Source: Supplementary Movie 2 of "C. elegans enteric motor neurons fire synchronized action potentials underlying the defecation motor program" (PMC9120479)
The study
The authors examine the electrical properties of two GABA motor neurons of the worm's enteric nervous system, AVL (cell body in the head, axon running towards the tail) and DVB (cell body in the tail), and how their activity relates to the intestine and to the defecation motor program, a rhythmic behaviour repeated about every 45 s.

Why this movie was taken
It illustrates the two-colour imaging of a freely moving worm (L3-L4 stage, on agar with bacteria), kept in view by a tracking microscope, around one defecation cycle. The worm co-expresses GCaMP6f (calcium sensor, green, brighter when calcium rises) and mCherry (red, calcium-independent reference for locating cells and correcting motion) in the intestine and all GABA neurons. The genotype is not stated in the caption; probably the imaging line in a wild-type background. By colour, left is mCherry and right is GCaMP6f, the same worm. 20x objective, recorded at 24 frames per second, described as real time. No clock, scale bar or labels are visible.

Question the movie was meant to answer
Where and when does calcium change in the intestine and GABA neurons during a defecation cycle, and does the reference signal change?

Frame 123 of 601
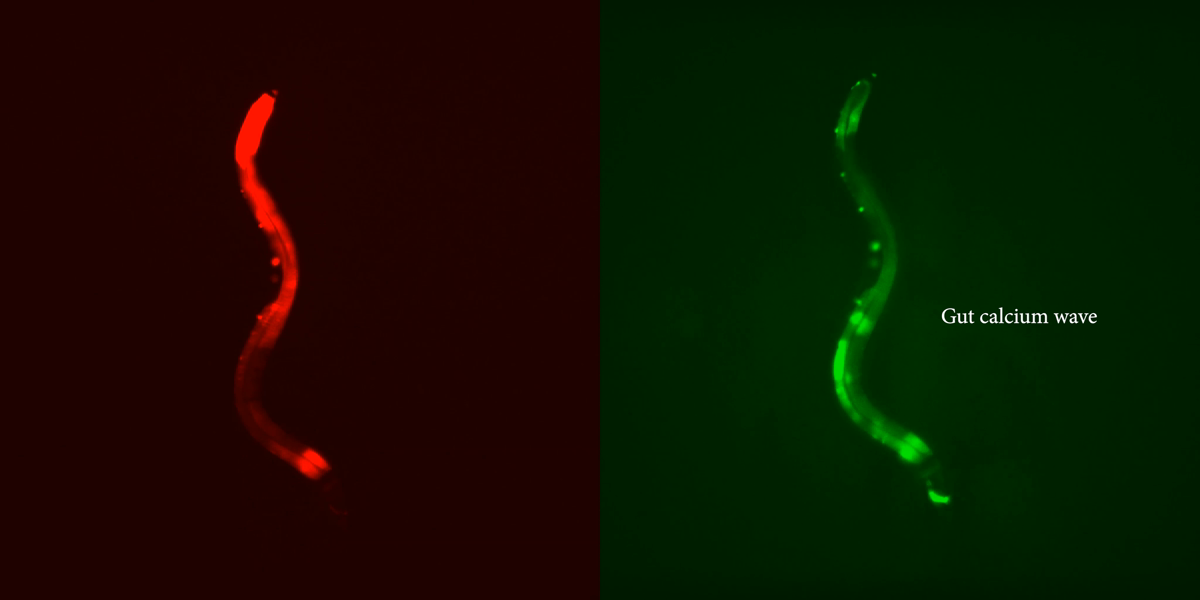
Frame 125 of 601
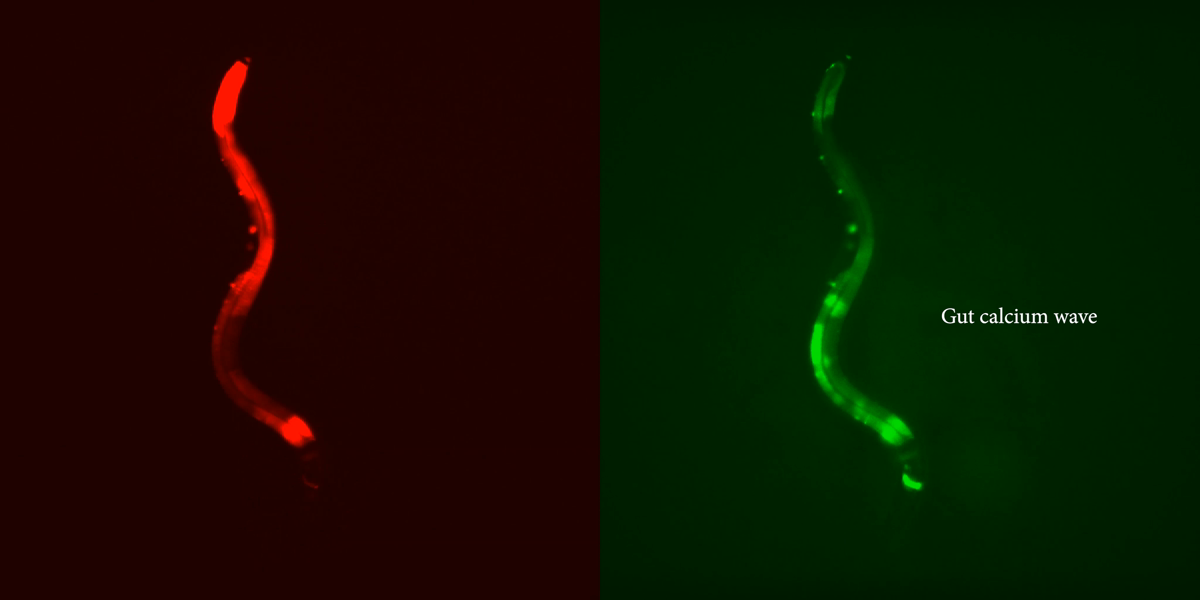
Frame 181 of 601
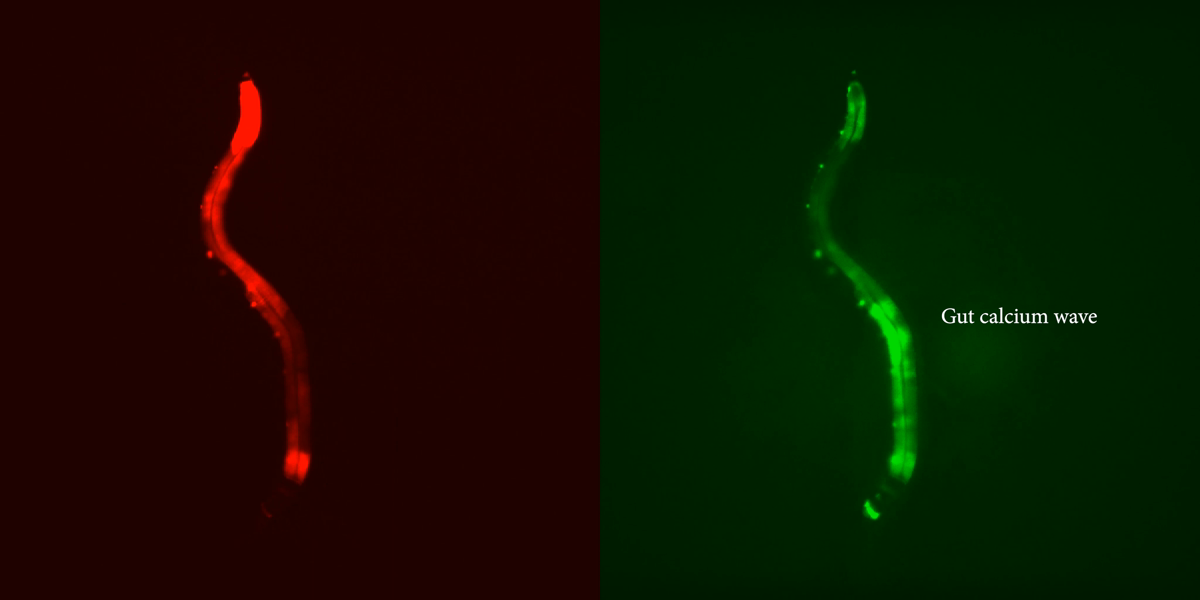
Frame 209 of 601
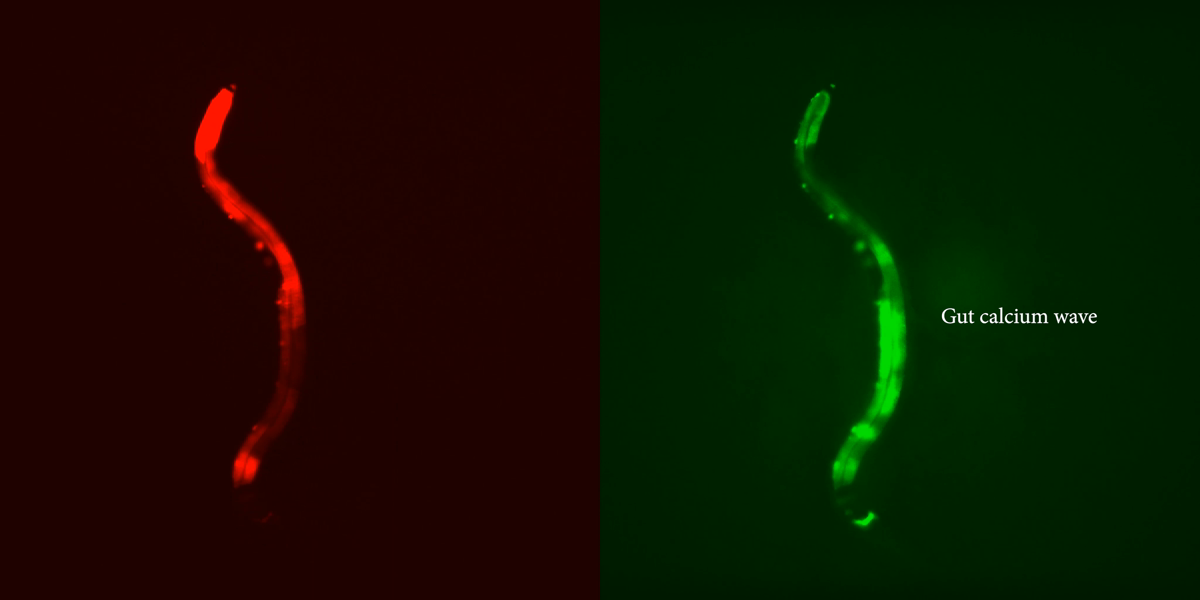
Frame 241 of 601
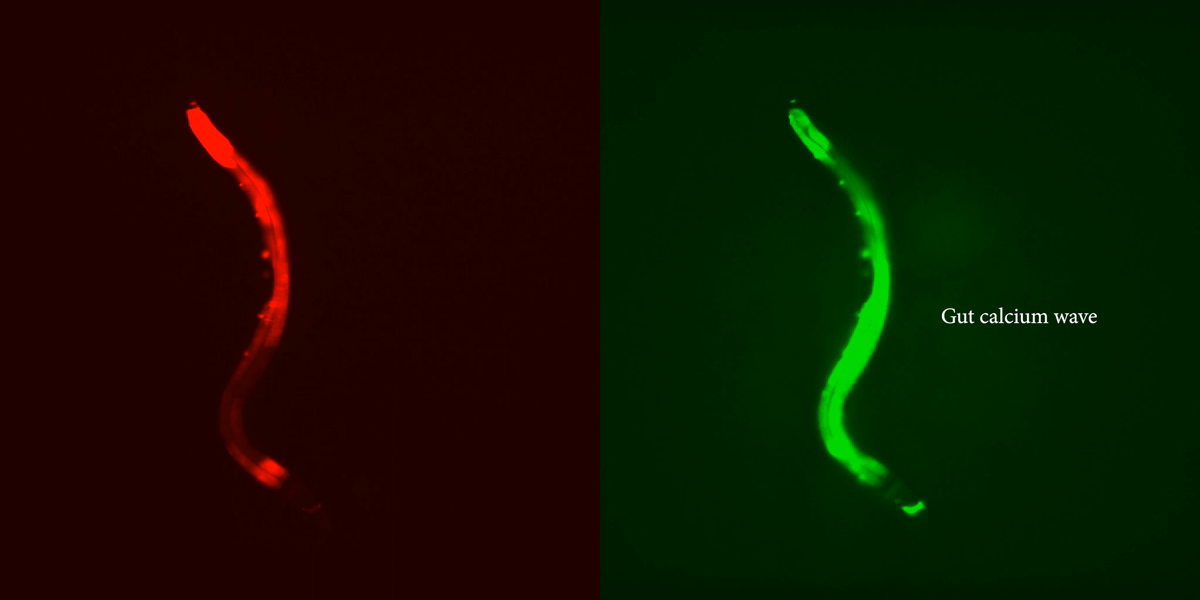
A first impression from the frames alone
The gut calcium wave starts in the mid and anterior gut and reaches the tail end last. GCaMP rises first in a mid-gut patch (about 2.4 s), then in patches toward the head, and only from about 8 s in the rear half. The terminal gut is last, at about 10 s. mCherry does not rise to match where it is usable. Earlier work places the usual start in the posterior gut. The pacemaker site may therefore shift in freely crawling worms, or a posterior start may be hidden by a weak GCaMP response there. The late posterior rise is clearly seen, which argues against a wholly blind posterior reporter.

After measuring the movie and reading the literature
Worm gut calcium wave starts mid-gut, not tail
In one cycle of one crawling worm, calcium rose first in the middle of the gut and then towards the head, about six seconds before most of the rear gut, but the authors already say the wave starts at the front and none of their other plotted normal-worm waves shows this mid-gut start.

The tests that would settle the cause cannot be run here: there is no immobilised worm, no second sensor, no further complete cycle of this worm, and the red reference is saturated in the terminal gut. What follows describes one wave in one worm.

The usual account is that gut calcium starts at the rear and sweeps forward. In this movie, with the head identified by the nerve-ring crescent and AVL and the tail by DVB, calcium first rises at 2.5-2.6 s in a band across the gut at about 46% of body length, then at 36-40% by 3.3-4 s and at 21-28% by 5.2-6.2 s. Almost the whole rear half waits until 8.3-9.6 s; one bin, at 57%, crosses at 6.3 s. Red does not rise to match, and the detector finds nothing in a quiet period. The order is real in these pixels.

Three results go against the first reading. The terminal gut is not simply last: a small patch brightens at 7.2-8.3 s, before the gut in front of it, and cannot be motion-corrected. The most anterior gut reaches half-rise as late as the tail. And the mid-gut start does not repeat: Movie 1 starts at the front with a lead of about a second, and by eye none of the four wild-type waves plotted for the dual-colour line shows it. Those waves are nearly simultaneous, some leading at the front and the tail end.

The paper says of this very movie that the wave was 'initiated at the anterior gut', and Fig. 5e plots a front-first onset with a smaller terminal lead. Waves in the opposite direction had been noted, and mid-gut starts are described for egl-8 mutants. Left unreported is the mid-gut site, the six-second lag and a second rise of the same segment about 21 s after the first, which is shorter than the 36-50 s cycle.

That early second rise, and isolated spots between waves in the paper's mutant kymographs, fit local activity that may or may not trigger the wave. If it does not, a tail-end start of the wave proper remains possible. Uneven sensor load is also open, because gut GCaMP and mCherry come from different constructs. I find a real timing pattern, already reported in its main claim, with an unexplained detail from a single cycle.

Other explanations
1) Ectopic or isolated local activity, separate from the pacemaker, by chance (or by blue light or transgene) just before the wave. For: second rise about 21 s after the first start versus a 36-50 s cycle (Supp. Fig. 4c); isolated stripes or spots between waves, not recruiting the gut, in inx-1, inx-1 rescue and exp-2 kymographs. Against: here it spread over many bins and merged into the full wave. About 0.45; it overlaps with the best explanation and differs only in whether the patch triggers the wave, which was not tested.
2) Hidden posterior start: dim rear baseline (25-55 at 0.67-0.84), saturated red behind, terminal patch at 7.2-8.3 s, posterior-end lead in Fig. 6b left and Supp. Fig. 5b. Against: terminal baseline (58-125) is not dim, and no sustained terminal rise is seen before 7 s. If the mid-gut patch is ectopic, the true wave could start at the tail: about 0.25.
3) Uneven sensor load: gut GCaMP is from Pinx-16, mCherry only on Punc-47/Punc-47mini constructs, so the ratio corrects motion, not sensor amount. Untested; about 0.15.
4) Orientation error: excluded by landmarks. 5) Motion, focus or splicing: under 0.03. 6) Neurons mistaken for gut: excluded by the across-width median.

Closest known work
Nearest, opened: PMC9120479 (source) states an anterior start for this very movie and plots front-first onset (Fig. 5e). Left as new: only the mid-gut site, the length of the lag and the second rise, in one cycle.
PMC2409367 (opened): posterior start, but 'calcium waves progressing in the opposite orientation have also been observed', citing Nehrke 2008 (not opened; its title says freely moving worms).
PMC4657007 (opened): posterior origin; cites egl-8 mutants whose waves sometimes start mid-intestine and/or go rearward, and inx-16 mutants with misdirected waves. Same: mid-gut origin. Differs: mutants.
PMC9374441 (opened): posterior-to-anterior model; imaged int9 only, so cannot show origin.
PMC3784516 (opened, keyword passages): nothing on origin.
PMC13273741 (title and abstract only): inx-16 and the gut wave. Other searches gave nothing closer.

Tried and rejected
Motion/focus (red does not rise); neuron contamination (across-width median); detector noise (0/29 false onsets in a quiet window); head/tail confusion (landmarks). 'Terminal gut strictly last' rejected: patch at 7.2-8.3 s, and front-most gut is as late. 'Mid-gut is the usual start' not supported: 0 of 5 other waves. 'Crawling shifts the pacemaker' cannot be tested. Midline tracking failed at 14.8-15 s and 19.2-20.5 s; not used for onsets.

